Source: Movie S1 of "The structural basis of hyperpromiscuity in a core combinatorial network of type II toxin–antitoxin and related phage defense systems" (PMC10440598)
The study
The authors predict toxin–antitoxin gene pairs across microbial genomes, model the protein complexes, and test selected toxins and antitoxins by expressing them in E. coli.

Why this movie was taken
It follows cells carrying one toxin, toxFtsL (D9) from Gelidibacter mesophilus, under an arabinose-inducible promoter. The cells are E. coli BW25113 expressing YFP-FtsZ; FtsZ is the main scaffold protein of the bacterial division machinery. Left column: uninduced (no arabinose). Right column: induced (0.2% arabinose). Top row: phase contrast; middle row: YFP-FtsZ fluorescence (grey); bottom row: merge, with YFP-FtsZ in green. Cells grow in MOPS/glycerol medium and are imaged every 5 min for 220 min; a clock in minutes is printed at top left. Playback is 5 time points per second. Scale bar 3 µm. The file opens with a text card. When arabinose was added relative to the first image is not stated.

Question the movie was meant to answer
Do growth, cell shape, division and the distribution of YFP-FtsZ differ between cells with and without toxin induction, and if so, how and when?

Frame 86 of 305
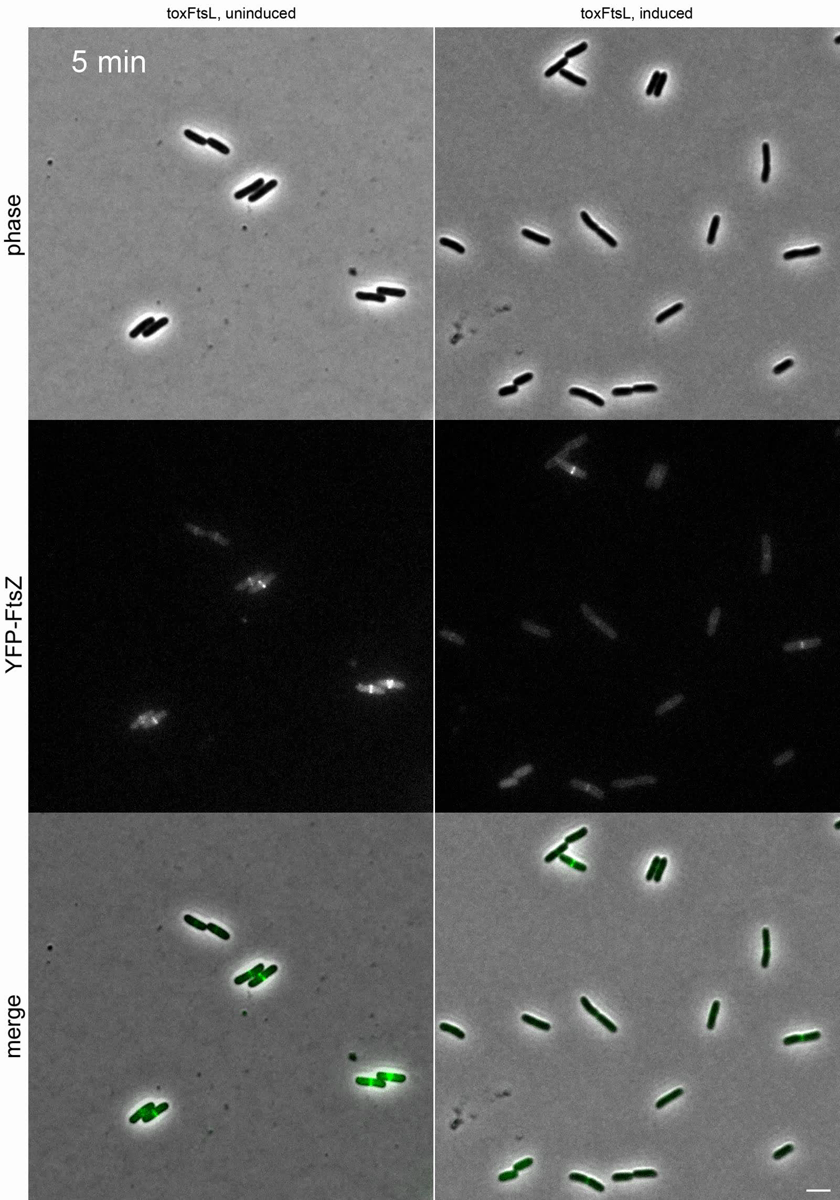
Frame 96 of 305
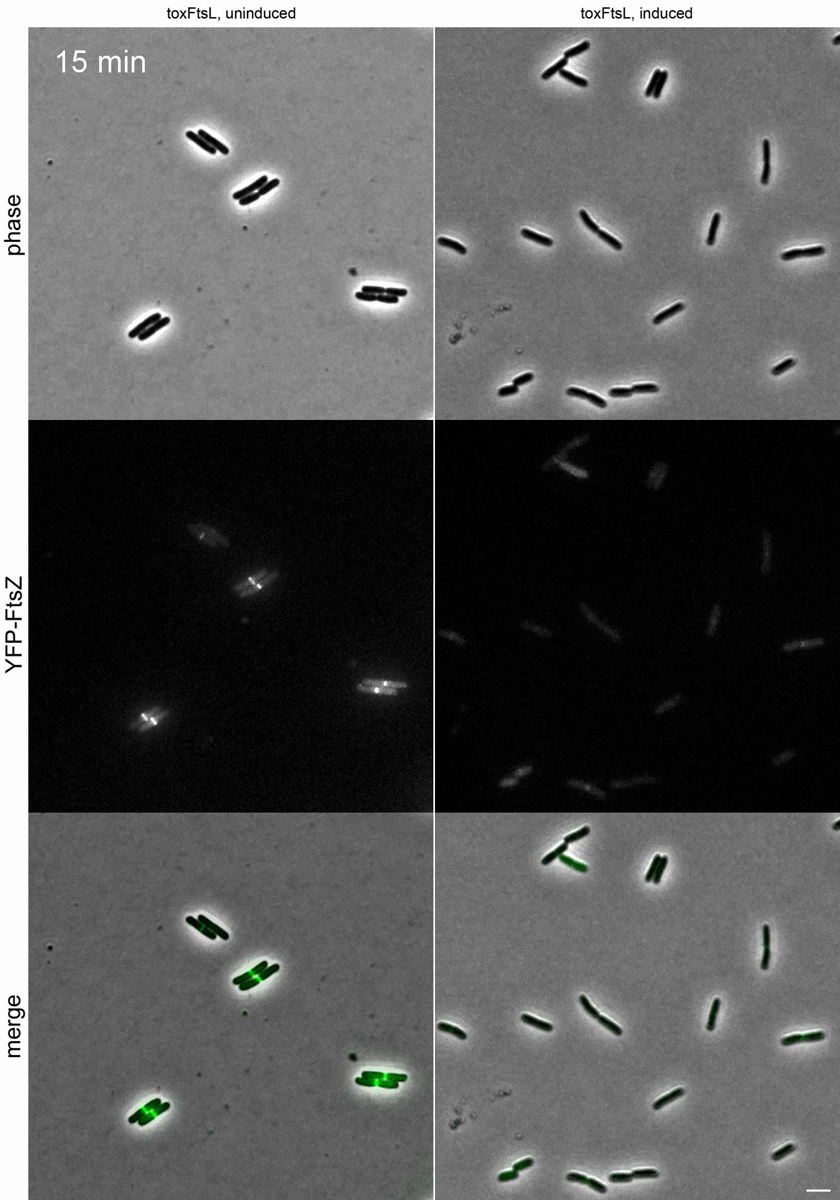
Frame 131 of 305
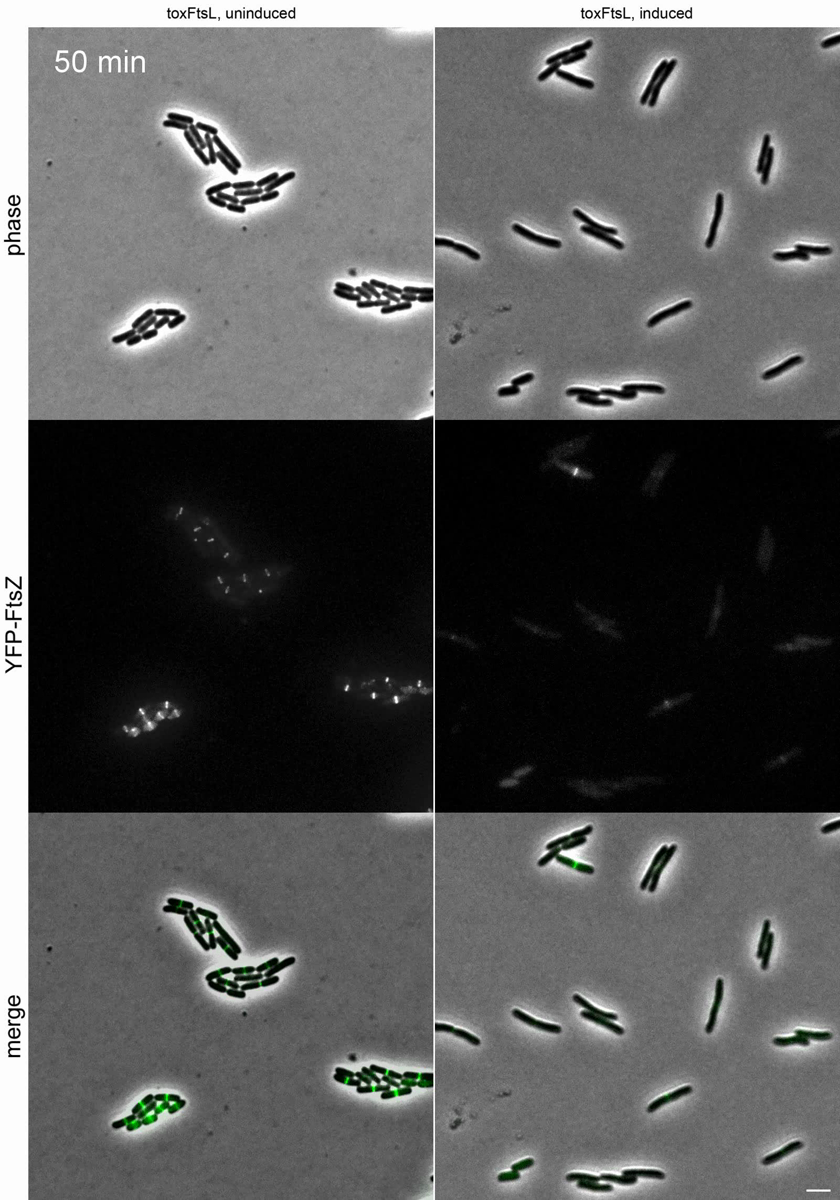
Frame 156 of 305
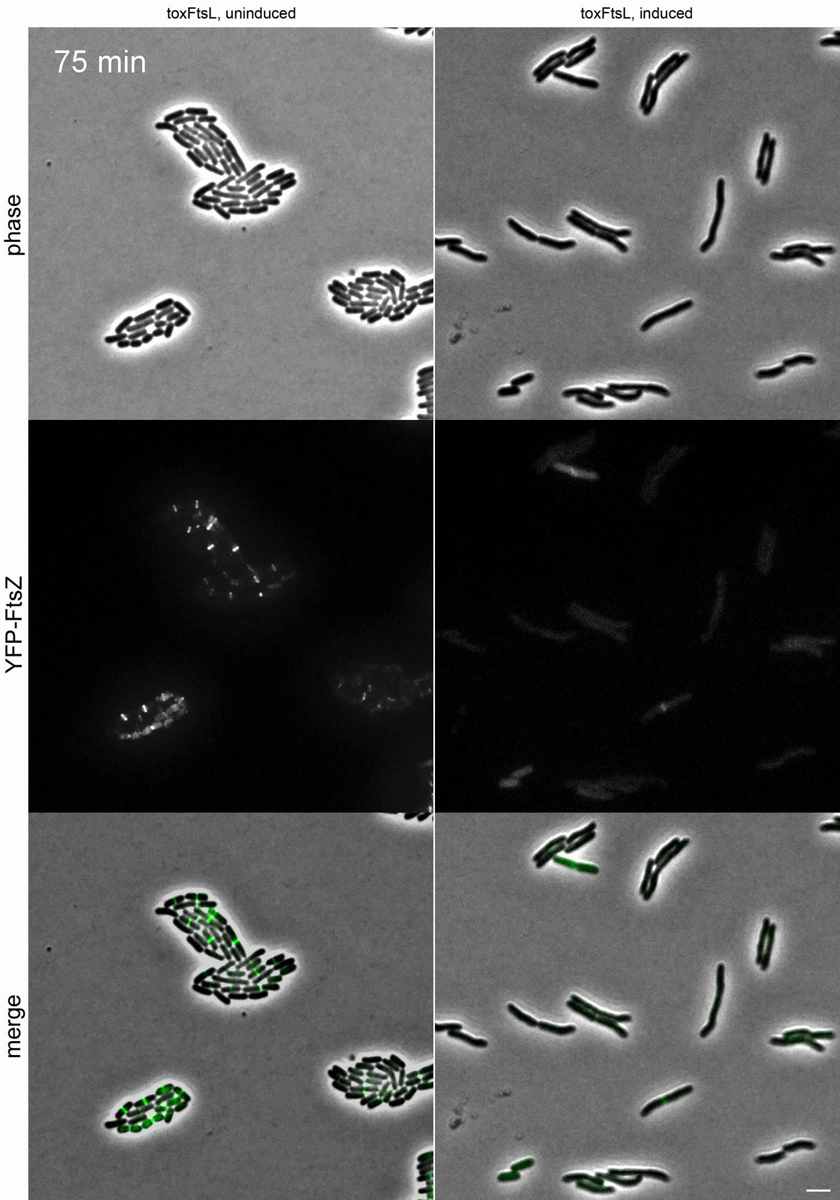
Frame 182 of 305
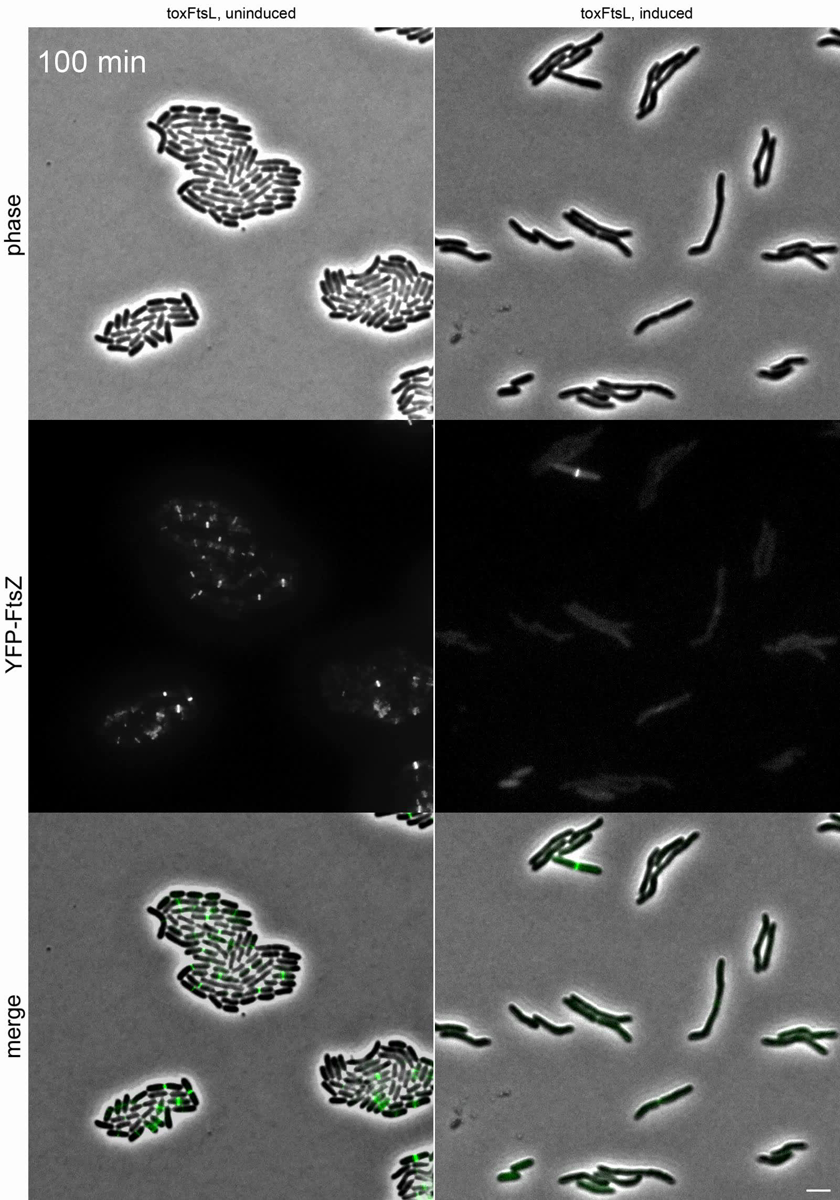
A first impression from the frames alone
The cell with most YFP-FtsZ builds, loses and rebuilds a midcell ring for over two hours but never constricts. Seen: the ring is present at 5-10 min, lost by 15, back at about 25-65, spread into spots by 75, compact at 90-135, and gone within one 5-min step at 140, with weak bands returning at 150-165 min. No notch or separation appears, while dimmer neighbours divide once. Known: a ring normally persists until constriction. Inference: site selection and polymerisation work, but the ring does not mature, and whole-ring collapse followed by reassembly at the same place suggests a fluctuating condition (energy, membrane anchoring or late-protein recruitment). High YFP-FtsZ could itself make rings unproductive. This is one cell.

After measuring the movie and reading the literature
Toxin-treated cell starts to pinch, then stalls
In one bacterium making the toxin, the ring that guides division vanished and re-formed at the same place, the cell then narrowed slightly there, and the narrowing stalled as growth slowed, shortly before the ring was lost.

Bacteria divide by assembling FtsZ into a ring at midcell, which recruits the enzymes that build the dividing wall. The first reader saw this ring repeatedly vanish and re-form in the brightest toxin-induced cell without any narrowing. The cause cannot be tested here: there are no labels for late division proteins, no brightness-matched uninduced cells and no second movie.

The ring changes are real in this one cell. Midcell signal relative to the body is 2.6 at 10 min, 1.36 at 15, up to 4.9 at 60, 1.6-1.75 as spots at 70, 75 and 85 (compact at 80), up to 4.4 at 90-135, and 1.07 at 140, with weak returns at 155 and 165. At 140 total fluorescence rose 3% while the body brightened 22%, so the material spread out. Another ring in the field held at 70-90; none was available as control at 140.

"Never constricts" is not supported. Width at the ring site falls from about 5.9 px at 50-65 min to 4.8 at 125-135 and 4.6 at 140-150, then stays at 4.5-4.8; flanks are about 6 and 7 px. Three thresholds agree, and an undivided filament has no equally deep minimum. This is about 0.15 um in one cell, near the optical limit.

Timing counts against a simple story in which ring loss stops constriction. A first small narrowing comes at 75 min, when the ring was in spots; the main narrowing is nearly complete by 130, before ring loss at 140. Elongation slows at about 125 and YFP stops accumulating at about 140. I infer a shared slowdown, matching the paper's delayed growth arrest.

Other induced cells weaken the idea that cycling means failure. Seven of nine followed cells divided once. Of the two with clear ring loss and return, one divided by 40 min. Only the target cell shows a stalled waist with ring loss.

Transient FtsZ assemblies before a persistent ring are described in untreated slow-growing E. coli (PMC9426451), and rings that dissolve without division in elongated cells (PMC9233674). The source paper's passages read and Fig. 4 report elongation and FtsZ delocalisation, not these events; supplementary figures S11 and S12 were unavailable. What remains is a small single-cell case of a known kind. Specific action on late division proteins is possible but untested.

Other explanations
1. Specific interference with late-protein recruitment or activation (about 20%). For: FtsL-like region; B. subtilis rings dissolve after late-protein depletion. Against: 7 of 9 induced cells complete one division; no late protein imaged. Slow toxin build-up could reconcile these.
2. High YFP-FtsZ makes rings unproductive (about 12%). For: brightest induced cell and one of two non-dividers. Against: the other non-divider, E, is dim. The matched uninduced test could not be run.
3. Depolarisation or energy fluctuation (about 5%). For: abrupt loss near growth slowdown. Against: paper states the division effect is not caused by partial depolarisation (SI Fig. S12 not seen); a field-mate's ring did not blink at 70-90.
4. Focus, drift or display (about 3%). Against: conserved total, unchanged sharpness.
For the waist alone: undulation, halo or the thinner left half. Filament E, which never divided, has minimum 5.2-5.5 against median 5.7-6.1, shallower; but it is a single control and not strictly ringless, as weak midcell signal is seen until about 105 min.

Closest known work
Nearest: PMC9426451 (opened, passages): untreated slow-growing E. coli, including glycerol medium, show large fluctuations from transient FtsZ assemblies before a persistent ring; FtsN then arrives and constriction follows. Same: coming and going, persistent ring, narrowing. Differs: no toxin; division completes.
PMC9233674 (opened, passages): FtsZ rings form and disassemble without division in UPEC filaments and damX-deleted elongated cells; once a ring started to constrict it stayed until a late stage. Differs: no toxin; here a shallow waist outlasts the ring.
PMC5108771 (opened, passages): B. subtilis rings dissolve on late-protein depletion and return on FtsW re-induction.
PMC8079713 (opened, passages): B. subtilis, FtsZ inhibitor stops early rings but constricting rings continue.
PMC5624674 CbtA (opened, passages): toxin removes Z rings; bi-lobed cells arise from pre-constricted cells. PMC3961180 Kil (opened, passages): Z rings ablated, filaments form.
Left as new: a single cell with a shallow stalled waist and ring loss under this toxin.

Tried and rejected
Rejected after checking: my earlier claims that the waist forms only during the sustained ring and that ring loss stops it; a check shows early narrowing at 75 and a plateau before 140. My label 'ringless' for filament E was also wrong. Methods dropped: relative YFP threshold merged the touching neighbour; free waist search locked onto other places before about 50 and at 95-100 min, replaced by a site-anchored measure (its anchor was set from the a check positions, so it is not independent); neighbour crops were mis-centred in a check and redone; field-wide spot counts are mostly noise. Uninduced ring lifetimes seen only by eye; crowding and separate fields prevent brightness matching. Focus explanation tested and disfavoured.

